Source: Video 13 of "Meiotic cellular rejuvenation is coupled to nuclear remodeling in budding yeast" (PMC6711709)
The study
The authors isolate replicatively aged diploid Saccharomyces cerevisiae (SK1 background), induce gametogenesis (meiosis and spore formation) by starvation in sporulation medium, and use time-lapse fluorescence microscopy to follow age-associated material in the cells.

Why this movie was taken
It follows age-associated protein aggregates and the vacuole together in one aged cell (eight generations old, strain UB12163, no mutation under test stated) during gametogenesis. Hsp104-mCherry, a tagged chaperone, marks protein aggregates; Vph1-eGFP marks the vacuolar membrane. The caption does not give display colours; from the signal patterns, green appears to be Hsp104 and magenta Vph1. Single panel, with parts of other cells at the edge. Deconvolved wide-field images, shown as maximum intensity projections over 8 µm. Methods give live imaging at 30°C with one image every 15 min for 15-18 h; the exact span of this clip is not stated, and no clock is printed. Playback is four frames per second, so many file frames are repeats. Scale bar 2 µm.

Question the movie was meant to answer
How do the Hsp104 and Vph1 signals each behave over time during gametogenesis, and is there any relation in timing between them?

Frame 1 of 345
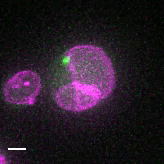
This aged diploid yeast cell has kept its vacuole whole and holds its aggregated protein in one deposit, which suggests that the late, destructive part of gametogenesis has not begun. Hsp104 is a disaggregase that binds misfolded protein; ageing mother cells form one such aggregate and largely retain it at division (PMC4635334). Vph1 is a membrane subunit of the V-ATPase, the proton pump that acidifies the vacuole and keeps its proteases active.

Starvation makes the diploid go through meiosis and pack four nuclei into spores inside the old mother cell. In other work the mother's vacuole ruptures during spore maturation and material left outside the spores is digested (PMC10890087). The experiment asks what becomes of the aggregate, and whether its fate is timed to the vacuole's.

Here Vph1 outlines two large compartments, together filling most of the cell, and is brightest where they meet, probably because two membranes are pressed together or overlap in projection. Hsp104 forms one compact focus, under 1 µm across, beside the larger compartment. Its weak diffuse signal covers the whole cell, vacuole included, because the projection stacks cytoplasm above and below; the Vph1-free gap beside the focus is the clearest cytoplasm. The projection cannot show whether the focus touches the membrane, but it appears to lie outside the lumen. Without a nuclear or spore marker, the meiotic stage is unknown.

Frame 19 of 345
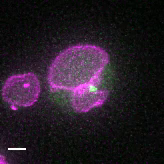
The aged cell keeps its aggregate as one body and its vacuole membrane closed while both are rearranged, so neither clearance nor lysis has begun. Two new images appear here, about half an hour at the stated interval.

The two large Vph1-bounded compartments change shape and the contact between them shifts. The Hsp104 focus moves from the outer flank of the larger compartment, along its border, to the cleft between the two. Vph1-free cytoplasm now shows on both sides of the cleft. Diffuse Hsp104 lies over the vacuole as well as these pockets in projection, so it is the continuous Vph1 rims, not the diffuse signal, that argue for intact compartments.

The aggregate is probably carried or squeezed through the narrow cytoplasm as the vacuole lobes deform, and it may be tethered to the membrane; rolling of the whole cell could add to the apparent movement. Its overlap with Vph1 is not evidence of uptake, because the projection stacks cytoplasm and membrane together.

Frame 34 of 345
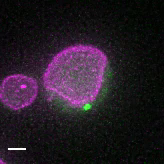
The aged cell now shows one large vacuole outline where there were two, probably because the compartments fused. The smaller one first overlaps the larger, with a bright Vph1 patch where their membranes stack, and then no separate lobe or clear dividing membrane remains, while the single compartment is broader than the old large one. Starved yeast commonly merge vacuoles, with Rab and SNARE proteins docking and joining the membranes. The smaller lobe could instead have slid above or below the larger one, where a projection would hide it.

The Hsp104 aggregate stays single and compact, moving from the former cleft to the vacuole's outer edge, where it sits largely beyond the Vph1 boundary. This strengthens the view that its earlier overlap was not uptake. It stays beside the membrane as the vacuole reshapes, which fits a tether or simple crowding. The cytoplasm along the flanks carries slightly more diffuse Hsp104 than cell regions equally near the edge, though the signal also lies over the vacuole in projection. The Vph1 rim is continuous, so neither lysis nor aggregate clearance is evident.

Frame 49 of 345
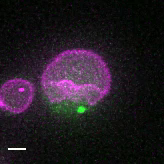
The aged cell has reorganised its vacuole and cytoplasm without opening the vacuole. After keeping a tapered shape, the vacuole changes abruptly: its far side rounds up, while the side facing the cytoplasm becomes folded, with a bright scalloped Vph1 ridge and hazier Vph1 beyond it. The membrane is probably dented inward by cytoplasmic contents, possibly the nucleus, so the projection shows a cupped surface obliquely. Starved cells shrink and reshape as water and membrane shift, which could leave such slack. A roll of the cell could also expose an existing fold. The small rounded outline at one lower corner may be a separate lobe, so the complete fusion I suggested earlier is less certain.

The Vph1-free cytoplasm, previously spread along two flanks, is now gathered beside the folded face. Diffuse Hsp104 there is modestly stronger than elsewhere near the cell's edge, as expected where cytoplasm is thickest, but no stronger than over the vacuole in projection. The aggregate lies in that pocket, still single and bright, just beyond the Vph1 boundary. Neither lysis nor clearance has started.

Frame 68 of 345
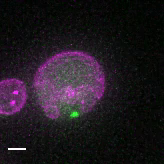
The aged cell's vacuole pushes lobes around the remaining pocket of cytoplasm, and the aggregate ends up in the mouth of that pocket. The folded face first resolves into arched domes, with small Vph1-rich structures beneath the central one. The strong ridge then disappears, leaving hazy Vph1 and a small bright cluster, while vacuolar lobes extend on both sides of the pocket. The fold has probably flattened or tilted as the vacuole pressed against its surroundings; some rotation of the cell would look similar.

The Vph1-free cytoplasm narrows from a broad band to a wedge between the lobes, and its slight excess of diffuse Hsp104 is lost. That fits cytoplasm displaced above or below the vacuole better than degradation, because the total Hsp104 signal over the cell barely changes. The Vph1 outline, though fainter along the lower lobes, is largely preserved, so I see no lysis. The aggregate remains single, compact and bright, so clearance has not begun.

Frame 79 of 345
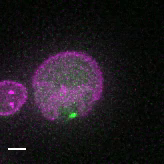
The aged cell holds its arrangement through what appears to be a single imaging step, with the vacuole closed and the aggregate uncleared. Vph1 still forms a continuous rim around the broad upper vacuole and leaves the wedge of cytoplasm between the lower lobes clear. A leaking vacuole would be expected to lose that boundary.

The changes are local. The small Vph1 cluster deep in the fold becomes a less distinct patch, and the separate rounded outline in one lower lobe blends into the rest of that lobe. Small membrane folds or vesicles there have probably flattened, shifted or joined the main vacuole, though a slight tilt of the cell could blur them too. The aggregate remains a single bright focus at the mouth of the cytoplasmic pocket. It looks slightly smaller, but an elongated deposit turning could do this, so I would not call it dissolution. Its staying in place as the membrane nearby changes fits confinement by the lobes or a tether.

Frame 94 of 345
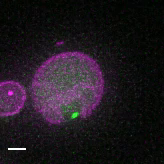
The aged cell's vacuole keeps remodelling around the trapped cytoplasm without opening. Its lower lobes first sharpen into rounded, Vph1-outlined fingers on either side of the pocket, then the one farther from the aggregate broadens and merges into the main outline. Meanwhile the hazy Vph1 patch deep in the fold disperses. The membrane is probably still flexible enough to bulge and relax, with slack from the fold being taken up as the lobes fill, although a slight tilt of the cell could contribute.

The Hsp104 aggregate stays at the pocket's mouth and turns from lying flat to oblique. It is still slightly smaller than in the first hours, but its total signal no longer falls, so there is no sign that it is dissolving. Vph1 still outlines the wedge of cytoplasm, so neither marker suggests lysis or clearance.

A small Vph1-channel speck appears about 1 µm outside the upper rim. With no cytoplasmic Hsp104 signal around it, it is probably extracellular material, not evidence of vacuole breakup.

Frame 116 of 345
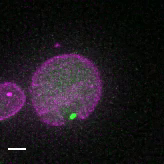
The aged cell stays in its pre-lysis state, with a closed vacuole that continues to flex around the pocket of cytoplasm. A faint arch of Vph1 appears beside the aggregate and is lost by the next visible change. The lobe on the opposite side of the pocket then becomes rounded and outlined before blending back into the main outline. These shallow folds probably form and relax in slack membrane, though slight rolling of the cell could also bring them in and out of profile.

The Vph1 rim persists throughout, so vacuole leakage is unlikely. Diffuse Hsp104 still covers the whole cell and shows no preference for the pocket, so it reports neither displacement nor loss of cytoplasm there. The aggregate remains compact and bright at the pocket's mouth, with no drop in its total signal, so clearance has not begun. Three new images appear here, roughly 45 minutes at the stated interval.

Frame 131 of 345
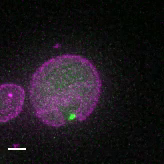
The aged cell remains in its pre-lysis state over about two imaging steps, roughly 30 minutes, with only small adjustments of the vacuole around the trapped cytoplasm. The lobe across the pocket from the aggregate rounds up again, as membrane with some slack would allow. The Hsp104 aggregate shifts little and stays single and bright at the pocket's mouth, while the Vph1 rim is still intact around the main vacuole.

Diffuse Hsp104-channel signal over the upper vacuole is as strong as in the pocket, as it was before this interval. It is probably mostly cytoplasm above and below the lumen, or autofluorescence; starvation-induced autophagy could also deliver Hsp104-mCherry to the lumen, where mCherry resists degradation. The projection cannot separate these, so diffuse Hsp104 cannot be used here to test for leakage. The neighbouring cell's vacuole changes outline too but keeps its Vph1 boundary, so it shows no sign of lysis either.

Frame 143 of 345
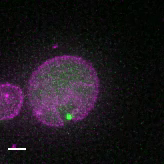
The aged cell keeps its vacuole closed and its aggregate intact for roughly another 30 minutes, while the lobes draw closer around the mouth of the cytoplasmic pocket. The gap between the lobes beside the Hsp104 focus narrows from about 1 µm to 0.6 µm, then relaxes slightly to about 0.8 µm. A small Vph1 curl shows within the edge of the lobe nearest the aggregate, probably a shallow fold or a small vesicle. Continued lobe swelling could do this, as could a slight roll of the cell.

The aggregate changes from oblique to rounder without obvious dimming, which again fits an elongated deposit turning, not dissolving. Most of its displacement is shared with the whole cell and the specks outside, so it has hardly moved relative to the vacuole. That fits confinement or tethering.

In the neighbouring cell, a second bright Vph1 spot appears and is gone by the next change, while its vacuolar rim persists. This is probably a transient membrane fold or cluster, not the start of lysis.

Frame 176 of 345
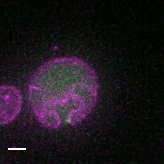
The aged cell's aggregate now loses most of its Hsp104 signal while the vacuole reorganises, the first sign of possible clearance. Over about four imaging steps, roughly an hour, the focus stays compact and bright for two steps, dims clearly in the third and is a faint remnant in the fourth, still at the pocket's mouth. Turning cannot explain so large a drop, and bleaching would not be so abrupt or spare the diffuse signal. Disassembly, degradation or Hsp104 release are possible, as is movement out of the imaged depth.

The Vph1 haze at the fold broadens before the dimming, then sharpens into a ridge as the focus fades. By the end, curved membranes surround the pocket and the lobe opposite the aggregate has a rounded outline. Forming spores may be pressing into the vacuole, but no marker shows them.

The outer Vph1 rim persists, so there is no overt vacuole collapse. Vph1 cannot rule out small leaks, however, so proteases could already be escaping.

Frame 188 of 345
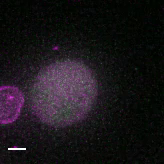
The aged cell's vacuole now lyses, and its aggregate disappears at nearly the same time. Within one imaging step, about 15 minutes, the Vph1 rim and lobes are lost and replaced by haze across the cell, while the last Hsp104 remnant vanishes. Neither focus drift nor bleaching explains this, because the neighbour keeps a sharp Vph1 rim.

Vph1 haze is at first dim, with two brighter patches beside the former fold; by the next change it has brightened over the former main vacuole and stays weakest at the former pocket. It is probably dispersed membrane fragments or eGFP cut from Vph1, since the tag resists proteolysis. Diffuse Hsp104 changes little: it lay over the whole cell before the collapse and still does, so it neither proves nor disproves mixing of lumen and cytoplasm. No focus remains.

Hsp104 dimmed a step or two before the rim collapsed. Early protease leakage could explain that order, and released proteases could have finished the clearance, but timing alone cannot prove it. No spores are visible with these markers.

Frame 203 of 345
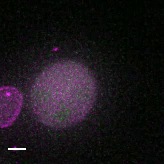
The aged cell stays in its post-lysis state for about two imaging steps, roughly 30 minutes: no Vph1 rim re-forms and no Hsp104 focus returns. Temporary dispersal or a brief loss of focus is therefore less likely, and the vacuole's collapse and the aggregate's loss look lasting. The Vph1 haze still spreads across most of the cell without dimming, which fits protease-resistant eGFP or fine membrane debris held inside the mother cell's wall.

The haze is uneven: strongest over the former main vacuole and weakest near the former pocket. Diffuse Hsp104 is nearly even, so the pocket stands out because it lacks Vph1, not because it clearly holds more chaperone. Freely diffusing eGFP should even out within seconds, so something probably keeps it or the membrane debris out of that region. Forming spores would do so, but a projection without a spore marker cannot show them.

The neighbour's vacuole changes shape and its internal Vph1 spot becomes more prominent, probably a membrane fold or cluster, while its rim persists. Whether this cell is sporulating is unknown, so its intact vacuole only rules out a fault of imaging.

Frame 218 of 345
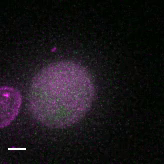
The aged cell stays in its post-lysis state for about two more imaging steps, now roughly an hour and a quarter after the vacuole collapsed. It has no Vph1 rim and no Hsp104 focus, so nothing suggests that the aggregate is re-forming or that a new vacuole has assembled.

The Vph1 haze remains unevenly spread, strong over the former main vacuole and poor near the former pocket. Hsp104 is only a few per cent higher in that Vph1-poor region, barely above the noise. A difference that lasts this long favours a compartment that excludes Vph1 debris over slow mixing. Forming spores are plausible, since their membranes would shield cytoplasm from the mother's proteases, but the region has no clear outline.

The neighbour's vacuole flattens to an angular outline and then rounds again with its rim intact. Its bright Vph1 spot now persists, so it is probably a stable membrane cluster or fold.

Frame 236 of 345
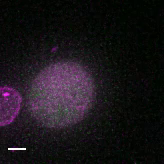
The aged cell stays in its post-lysis state for about two more imaging steps, now roughly an hour and three quarters after the vacuole collapsed. It forms no new Vph1 rim and no Hsp104 focus, so the loss of the aggregate continues to look lasting. The Vph1 haze is still held within the cell's outline, which again fits stable eGFP or membrane debris trapped by the mother's wall.

The Vph1-poor region near the former pocket persists in both steps, though it becomes less sharp. The slight Hsp104 excess there survives the first step and cannot be told from noise in the second. The persistent feature is therefore exclusion of Vph1, as forming spores might cause, while Hsp104 held in that region remains unproven.

The neighbour's vacuole again shifts between rounded and slightly angular, with its rim and bright Vph1 spot intact, so it has not lysed.

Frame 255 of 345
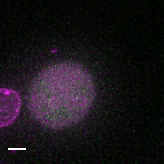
The aged cell remains in its post-lysis state for about three more imaging steps, roughly two and a half hours after the vacuole collapsed, but its Vph1 is beginning to gather. The haze is at first strongest over the former main vacuole. By the end it is more even there, and faint Vph1-rich patches lie in a row across the cell, beside the Vph1-poor region near the former pocket. They could be new spore vacuoles or clustering old membrane; seen this weakly, they could still be chance texture.

No Hsp104 focus returns. Hsp104 near the former pocket varies by only a few per cent between images, so its fading and strengthening there is mostly noise and does not report proteolysis or mixing.

The neighbour's vacuole changes from tapered to rounder, and its bright Vph1 spot comes to lie against the rim. The spot is probably a membrane cluster or fold attached there, and the intact rim shows this vacuole has not lysed.

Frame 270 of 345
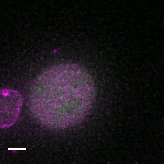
The aged cell now starts to organise compact Vph1 structures, roughly three hours after the vacuole collapsed. Over about two imaging steps, a Vph1-rich structure about 1 µm across appears on the side away from the neighbour, ring-like at first and then irregular, with a weaker ring-like one near the cell's centre. In a young cell filmed with tagged Vph1 in the same study, four small Vph1 bodies are left after the mother's vacuole lyses, one probably in each spore. New spore vacuoles fit here too, but clumped remnants of the old membrane remain possible without a spore marker.

No Hsp104 focus re-forms, so the aggregate still appears lost for good. The Vph1-poor region with faint Hsp104 shifts about 1 µm sideways, away from the neighbour. Spores moving inside the mother's wall could carry it, though the signal is close to noise.

The neighbour's vacuole bulges into an angular shoulder toward the aged cell, with its rim and bright Vph1 spot intact, so it has still not lysed.

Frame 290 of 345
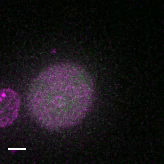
The aged cell continues to organise membrane over about two more imaging steps, roughly three and a half hours after its vacuole collapsed. The Vph1 structure on the side away from the neighbour stays in place, and the one near the cell's centre sharpens into a faint, incomplete ring about 1 µm across. Vph1 also starts to gather on the side facing the neighbour. Structures that hold their places from image to image are unlikely to be noise. Nascent spore vacuoles fit best, with old membrane debris the main alternative.

No Hsp104 focus returns with them. The small Hsp104 patch thins into scattered weak signal beside the central ring, so nothing suggests that the aggregate is re-forming.

The neighbour's vacuole loses its angular shoulder and narrows. Its rim becomes grainier, with more Vph1 speckle inside and a second bright spot at its visible edge. The membrane may be folding or being seen obliquely; its boundary persists, so it has not lysed.

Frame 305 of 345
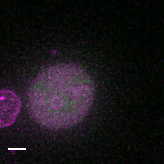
The aged cell keeps its new Vph1 structures for about two more imaging steps, now roughly four hours after the vacuole collapsed. The central ring persists, first as an angular, broken outline and then as a rounder one, little more than 1 µm across. The patch on the side away from the neighbour grows brighter, and a weaker one stands out on the side facing it. Three gatherings of Vph1 that stay in place are probably real structures. Nascent spore vacuoles fit, but clustered debris from the old membrane remains possible.

Weak Hsp104 signal gathers beside the ring, on the side away from the neighbour, and another patch appears on the flank facing it. These could be spore cytoplasm protected from the mother's proteases, though neither has a clear boundary. No compact focus returns, so the aggregate has not re-formed.

The neighbour's rim becomes smooth and sharp again and its second bright spot is gone from view, which supports folding or an oblique view over early lysis.

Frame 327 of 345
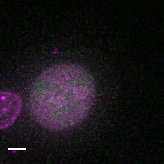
The aged cell now gives its best evidence so far for new membrane organisation, roughly four and three quarter hours after its vacuole collapsed. Over about three imaging steps, the central Vph1 structure varies between a clear ring, little more than 1 µm across, and a filled patch. The patch on the side away from the neighbour strengthens and looks partly ring-like, and the one on the side facing the neighbour becomes distinct beside the centre. Three such structures fit vacuoles forming in separate spores, as in the young cell of the same study that shows four. Clustered remnants of the old membrane remain possible, because the outlines are faint and incomplete.

Weak Hsp104 persists between these structures and along the flank facing the neighbour, as spore cytoplasm might, but has no clear boundary. No compact focus returns, so vacuole-like membrane appears without the aggregate.

The neighbour's second bright Vph1 spot reappears, then gives way to a dimmer one further inside. Its rim persists, which again fits folding or moving clusters, not lysis.

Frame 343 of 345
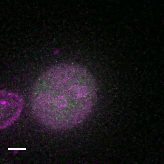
The aged cell ends with its clearest sign of new vacuole-like membrane, a little over five hours after the old vacuole collapsed. Over about two imaging steps, the central Vph1 structure first becomes an uneven ring with a bright spot on its edge, then a sharper ring just over 1 µm across. The patch on the side away from the neighbour reaches its brightest but is not clearly ring-like, and the third, facing the neighbour, stays weaker. Vacuoles forming in separate spores fit best; remnants of old membrane remain possible without a spore marker.

Weak Hsp104 persists around these structures and on the flank facing the neighbour, perhaps as soluble chaperone in spore cytoplasm. No focus returns, so the aggregate's loss outlasts the possible vacuole rebuilding.

In this cell, aggregate dimming closely precedes vacuole collapse and its disappearance coincides with it. That fits clearance by released vacuolar proteases, but one cell's timing cannot prove cause. The neighbour's Vph1 spots shift again and leave one prominent, while its rim persists: it has not lysed.

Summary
Starved diploid yeast undergo meiosis and package nuclei into spores. In other work, the mother's vacuole ruptures during spore maturation and material outside the spores is digested (PMC10890087). Times here assume 15 min per image change; 46 images give a clip of about 11.25 h.

For about 5.5 h, this aged cell keeps a Vph1-bounded vacuole and one Hsp104-marked aggregate. Two vacuolar compartments apparently merge, and the vacuole then lobes around a pocket of cytoplasm. The aggregate stays beside the vacuole, mostly at that pocket's mouth, so it is probably confined or tethered. Diffuse Hsp104 covers the whole cell in projection, before and after lysis, so it says little about leakage.

At about 5.5-6 h the aggregate dims over two steps while Vph1-lined folds sharpen around the pocket. At about 6 h, within one step, the vacuole rim collapses into haze and the last of the focus vanishes. Over the next five hours no aggregate returns. From roughly 2.5-3 h after lysis, three small Vph1 structures gather and strengthen, probably spore vacuoles. A neighbouring cell, of unknown stage, keeps its vacuole throughout.

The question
The movie answers this clearly for timing in one cell, and only partly for mechanism. Hsp104 stays in a single focus until about 5.5 h, falls to about 70% and then 40% of its signal by frame 176, and is gone by frame 188. Vph1 forms a changing but continuous boundary through frame 176, then becomes cell-wide haze by frame 188. Aggregate dimming therefore begins one or two steps before visible vacuole collapse, and complete loss coincides with it. Frames 203-343 show no return of the focus. This fits clearance by released vacuolar proteases, but one cell cannot prove cause. Loss of the Hsp104 focus could also mean chaperone release, and without a spore marker the aggregate's position relative to spores is unknown.

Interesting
1. Hsp104 dims before the Vph1 rim collapses (before and at frame 176). The vacuole may leak proteases before it ruptures, or disaggregation may start independently. I am confident of the order in this cell, but not of the cause. In two other movies of the study without a vacuole marker, the Hsp104 focus ends with an abrupt loss within one imaging step, so a two-step loss may not be general. Faster imaging with a soluble lumenal marker and a second aggregate marker, with and without vacuolar proteases, would separate these.

2. Small Vph1 structures appear after lysis (frames 255-343), at three lasting positions, one repeatedly ring-like and just over 1 µm across. They are probably new spore vacuoles, built without the aggregate: a young cell in the same study keeps four small Vph1 bodies after lysis. There, however, they are already visible before the mother's vacuole lyses; here they are seen only hours later, perhaps because haze hides them or because they form late in an aged cell. Old membrane debris remains possible. A spore-membrane marker, with old and newly made Vph1 labelled differently, would test this.

3. Vacuolar membrane becomes sharply curved around the cytoplasmic pocket just before lysis (frame 176), and a Vph1-poor region lasts near that pocket for more than two hours afterwards. Growing spores may press into the vacuole, help trigger rupture and then exclude its debris. This is a guess, since earlier folds came and went without lysis. Imaging spore membranes with Vph1, and blocking their growth, would test it.

